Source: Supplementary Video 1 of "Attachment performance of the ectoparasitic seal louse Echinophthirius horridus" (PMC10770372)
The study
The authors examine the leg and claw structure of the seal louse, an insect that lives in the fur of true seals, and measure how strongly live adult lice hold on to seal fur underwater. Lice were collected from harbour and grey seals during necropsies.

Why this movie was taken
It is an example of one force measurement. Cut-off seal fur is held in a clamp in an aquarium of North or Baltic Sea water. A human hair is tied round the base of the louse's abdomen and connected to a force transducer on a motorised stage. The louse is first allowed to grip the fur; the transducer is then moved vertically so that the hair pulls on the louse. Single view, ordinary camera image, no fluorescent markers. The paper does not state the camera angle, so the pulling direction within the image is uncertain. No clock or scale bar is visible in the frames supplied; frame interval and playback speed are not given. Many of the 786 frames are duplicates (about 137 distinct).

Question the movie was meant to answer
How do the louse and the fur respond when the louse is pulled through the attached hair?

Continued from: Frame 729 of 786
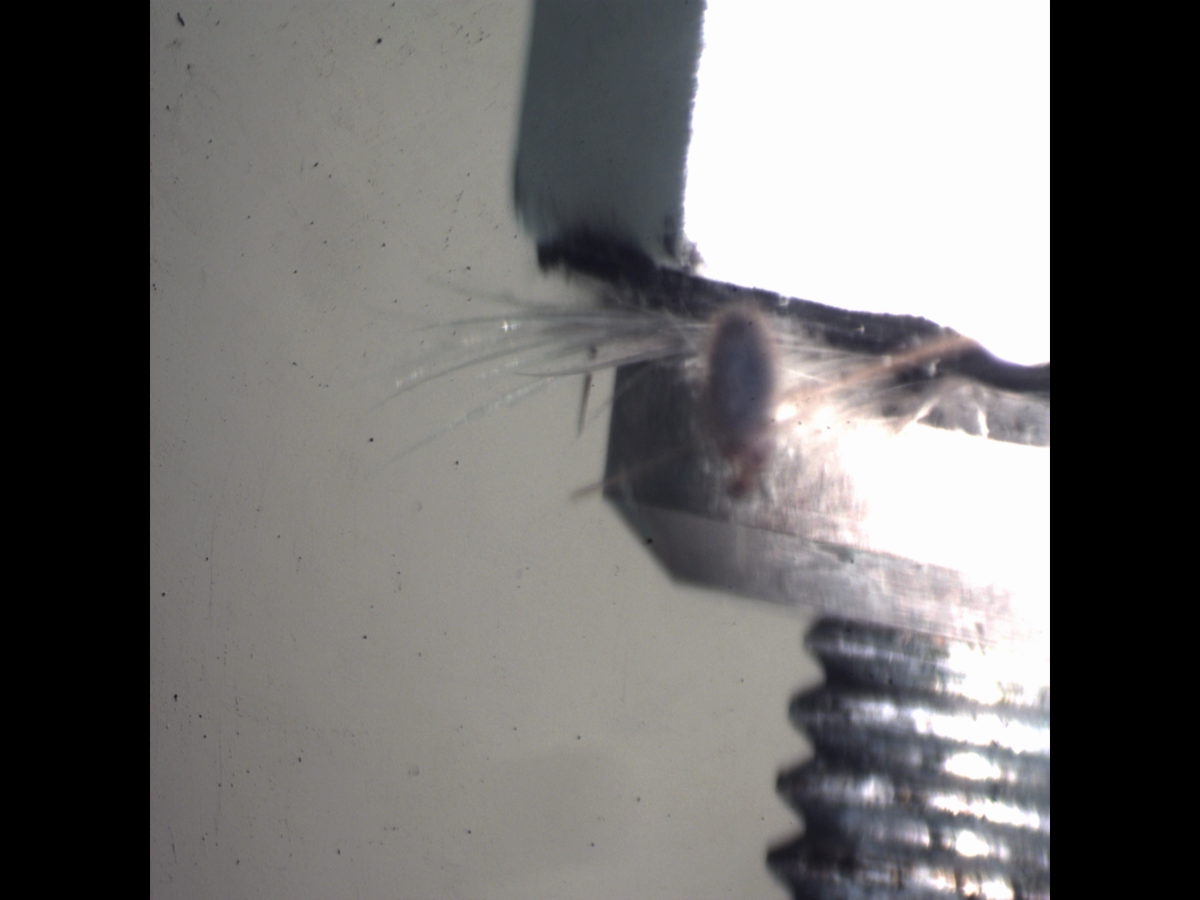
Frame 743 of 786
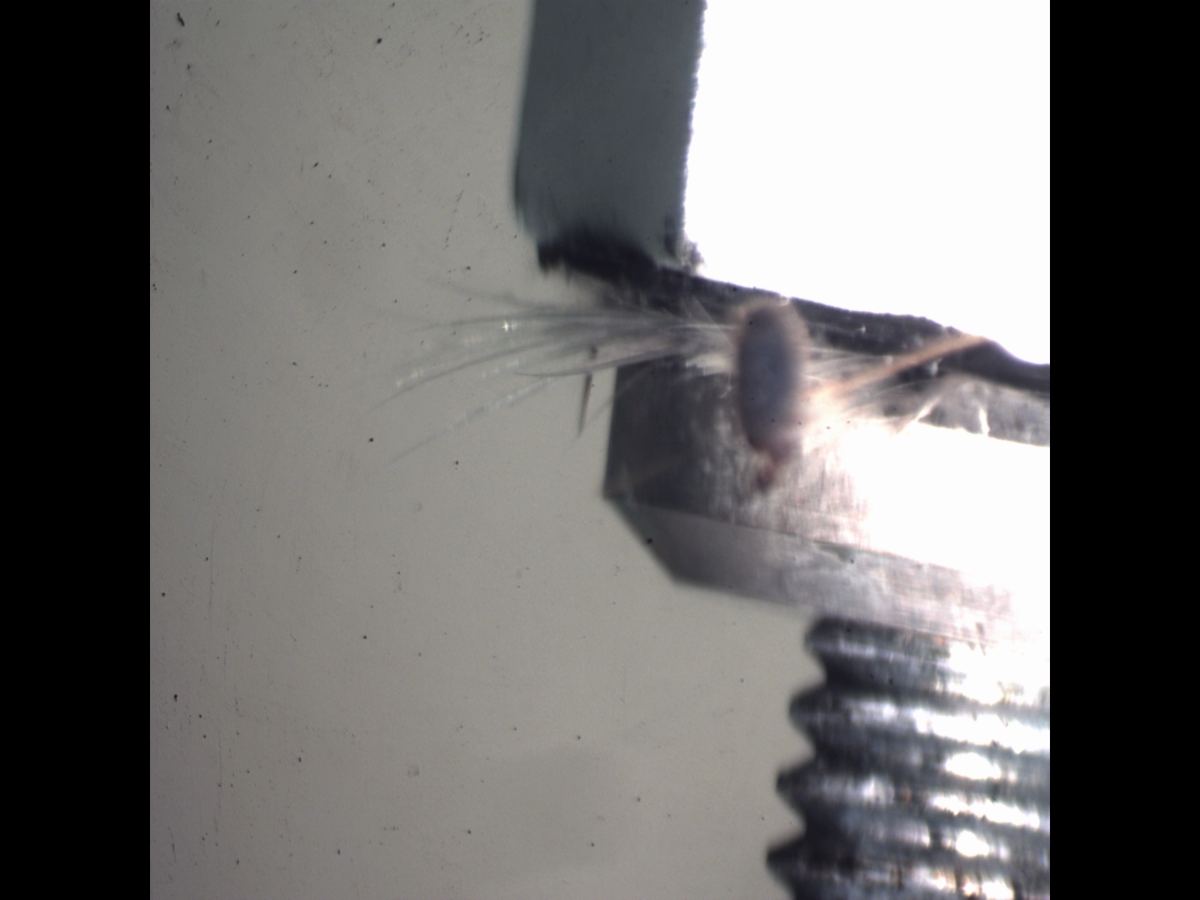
The louse is still being towed, and nothing in the fur visibly resists it. By frame 743 it has moved farther across the clamp face by a step much like the last one, so the tow is probably steady.

The abdomen keeps its oval outline and the reddish legs or front end stay compact in the same orientation. The louse therefore travels with little further rolling, and neither stepping nor a reach for new hairs can be seen. This fits legs held folded, but cannot show whether the claws are still closing; the pale strand below them can no longer be told from the bright metal.

The body's passage uncovers pale hairs at the clamp's edge, most of which lie much as the neighbouring fur does rather than being drawn after it. A faint strand from the upper jaw does meet the body, so a remaining contact with rooted hair could be missed. The tether's loose end has been drawn across the clamp edge and is almost lost against the metal.

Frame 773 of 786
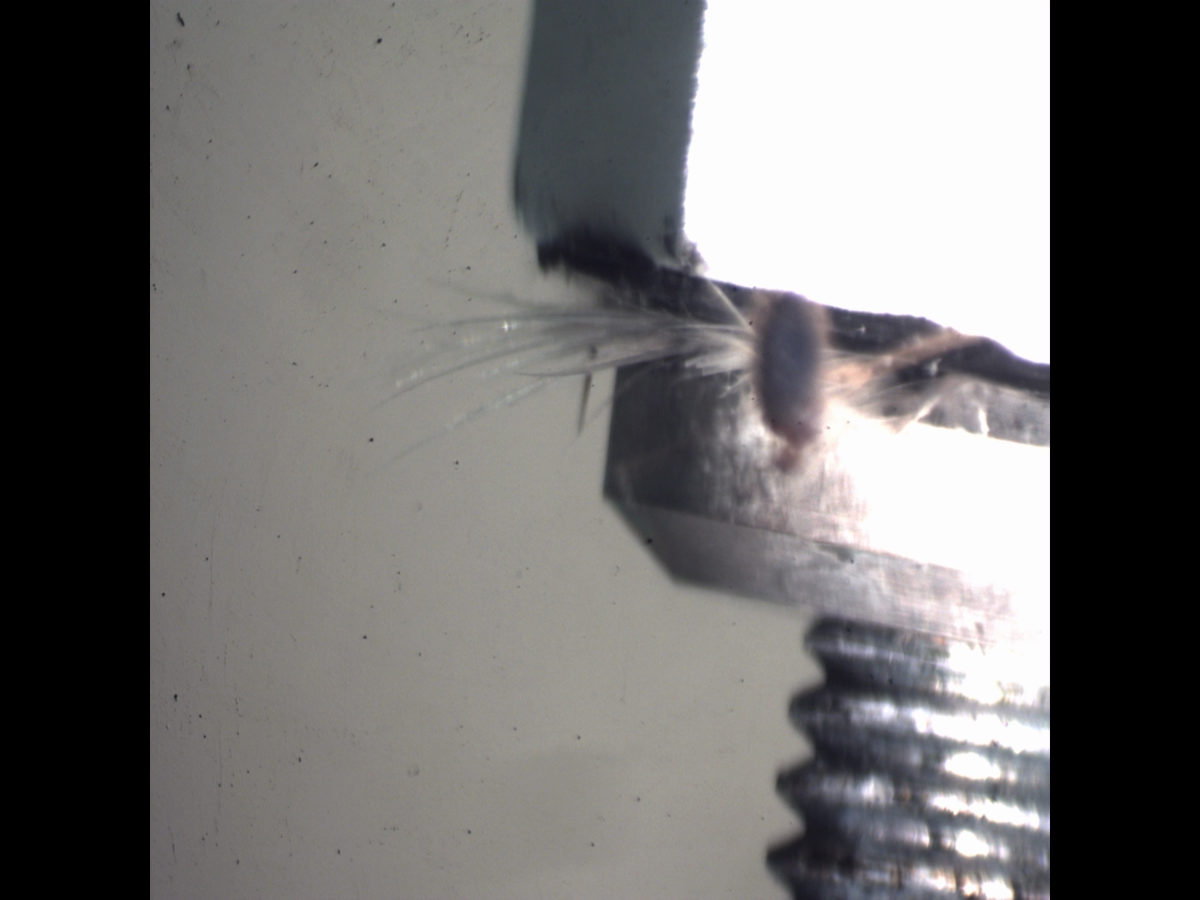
The louse is towed on, more slowly, and a strand that now shows clearly leaves open whether something still touches it from the clamp. The image near frame 763 blends two positions, and by frame 773 the body lies farther across the clamp face and nearer the upper jaw.

The abdomen keeps much the same outline and the reddish legs or front end stay compact, with no visible stepping or reaching. The tether beside the body looks broader and less straight, so it has probably turned in depth or lost some tension.

A straight, pale strand runs from the upper jaw to the abdomen's fan side. A fainter strand there at frame 743 probably was the same hair; it has shifted with the louse and now stands out. It is probably a rooted hair brushed aside by the abdomen or caught on its bristles, although a loose hair carried along would look similar. It meets the abdomen rather than the legs, so it is not evidence of a claw hold, and the body goes on moving past the clamp despite it.

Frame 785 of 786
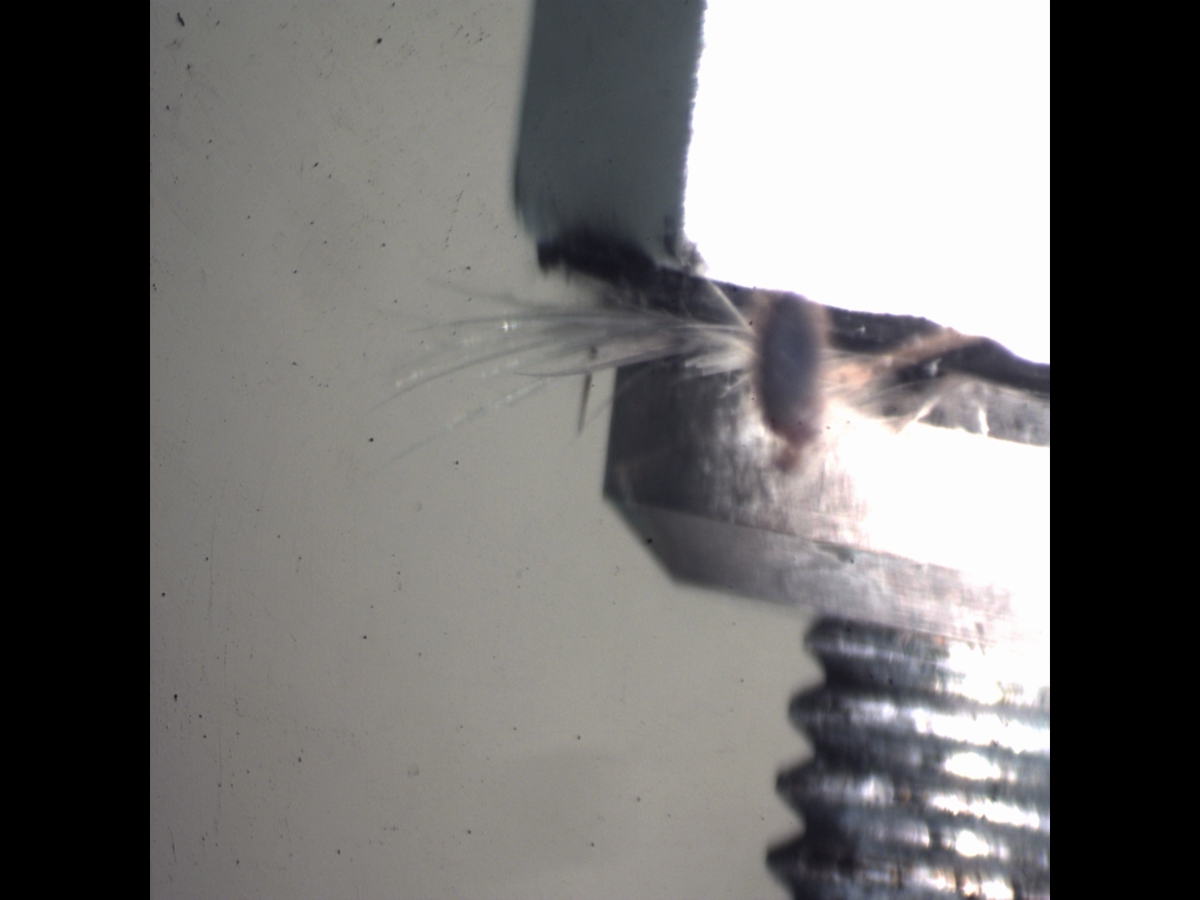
The louse, tether and fur show no visible change through to the end of the movie. Because these frames repeat one image, the stillness cannot show that the animal has reached a balance of forces or stopped moving its legs. The pale strand still meets the abdomen without shifting, so whether it restrains the louse stays undecided.

The movie answers its question in outline. Under the pull, the louse first swung quickly about its held front end, then held on for a long time while it crept and turned, with nearby hairs bending. It left its place abruptly near frame 625, turned over, and was then carried along with its tether, apparently in one piece. That sequence fits the detachment the authors say the recording shows. Most of the free fan is still rooted, so the weak point was probably a few claw-to-hair contacts or the few hairs they held, rather than the fur as a whole. Pale strands that travelled with the legs suggest that at least one hair broke or pulled out while a claw kept hold. The claws were never resolved, so other claws may simply have slipped off.

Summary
The seal louse and fur form a chain that carries load from the tether through body, legs and claws into rooted hairs. In this species other work describes a claw that clamps a hair against a thumb-like counterpart and needs steady muscle tension to stay closed [PMC12749021]; the claws are not resolved here. The louse rests until about frame 90. From there to about frame 195 its abdomen swings in one smooth movement, speeding up and then slowing, about the probably anchored front end, while nearby hairs bend and some spring back to the fan. From about 195 to 623 it stays held and creeps slowly toward the fur, interrupted by one abrupt turn at frame 387 and a small faster yield at 581. Near frame 625 it leaves its place within one image step, and by frame 639 it lies turned over and out of focus at the base of the fan, still tied to its tether. It then swings and is towed across the clamp until about frame 773, with pale strands travelling at its legs up to about 729. The final frames repeat one image.

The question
Under the pull, the louse first keeps its hold while its body swings, tilts and creeps and local hairs bend or rearrange (frames 91–623; compare 1 and 283). The hold then fails abruptly near frame 625, and the louse is later towed (699–773), which fits the detachment the authors say this recording shows. Most of the free fan remains in the clamp, so the fur did not fail as a whole. The pale strands that move with the legs suggest that at least one hair broke or pulled out while still grasped, but the movie cannot show whether other claws slipped, nor how much force was needed. A pale strand touching the abdomen at frames 773–785 leaves a last light contact possible.

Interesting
First, the response has two phases before failure: a quick swing, then creep several times slower, with the tether's bead slowing too. Easy slack and hair bending may be used up before claws and gripped hairs take the load. The slowing is measured; the cause is a guess, and movement in depth is not measured. The abrupt turn at frame 387 could be one claw or hair letting go. Because a new image appears only about every 15 frames, short pauses and small jumps cannot be judged. High-speed close-ups of the claws, synchronised with force, would test this.

Second, the body turns about its held end before release and lies the other way round afterwards. Turning could shift load between legs, or simply align the body with the pull. Rotation is likely; unequal loading is a guess. Varying the pulling direction and disabling single claws would test it.

Third, the louse seems to leave with hair still at its legs (frames 639–729). Claws may stay closed around lost hairs, so that in part the hair or its anchorage failed rather than the grip. Confidence is moderate, because the strands are blurred and could be entangled. Inspecting claws and hair ends after each pull, and comparing live with anaesthetised lice, would help.

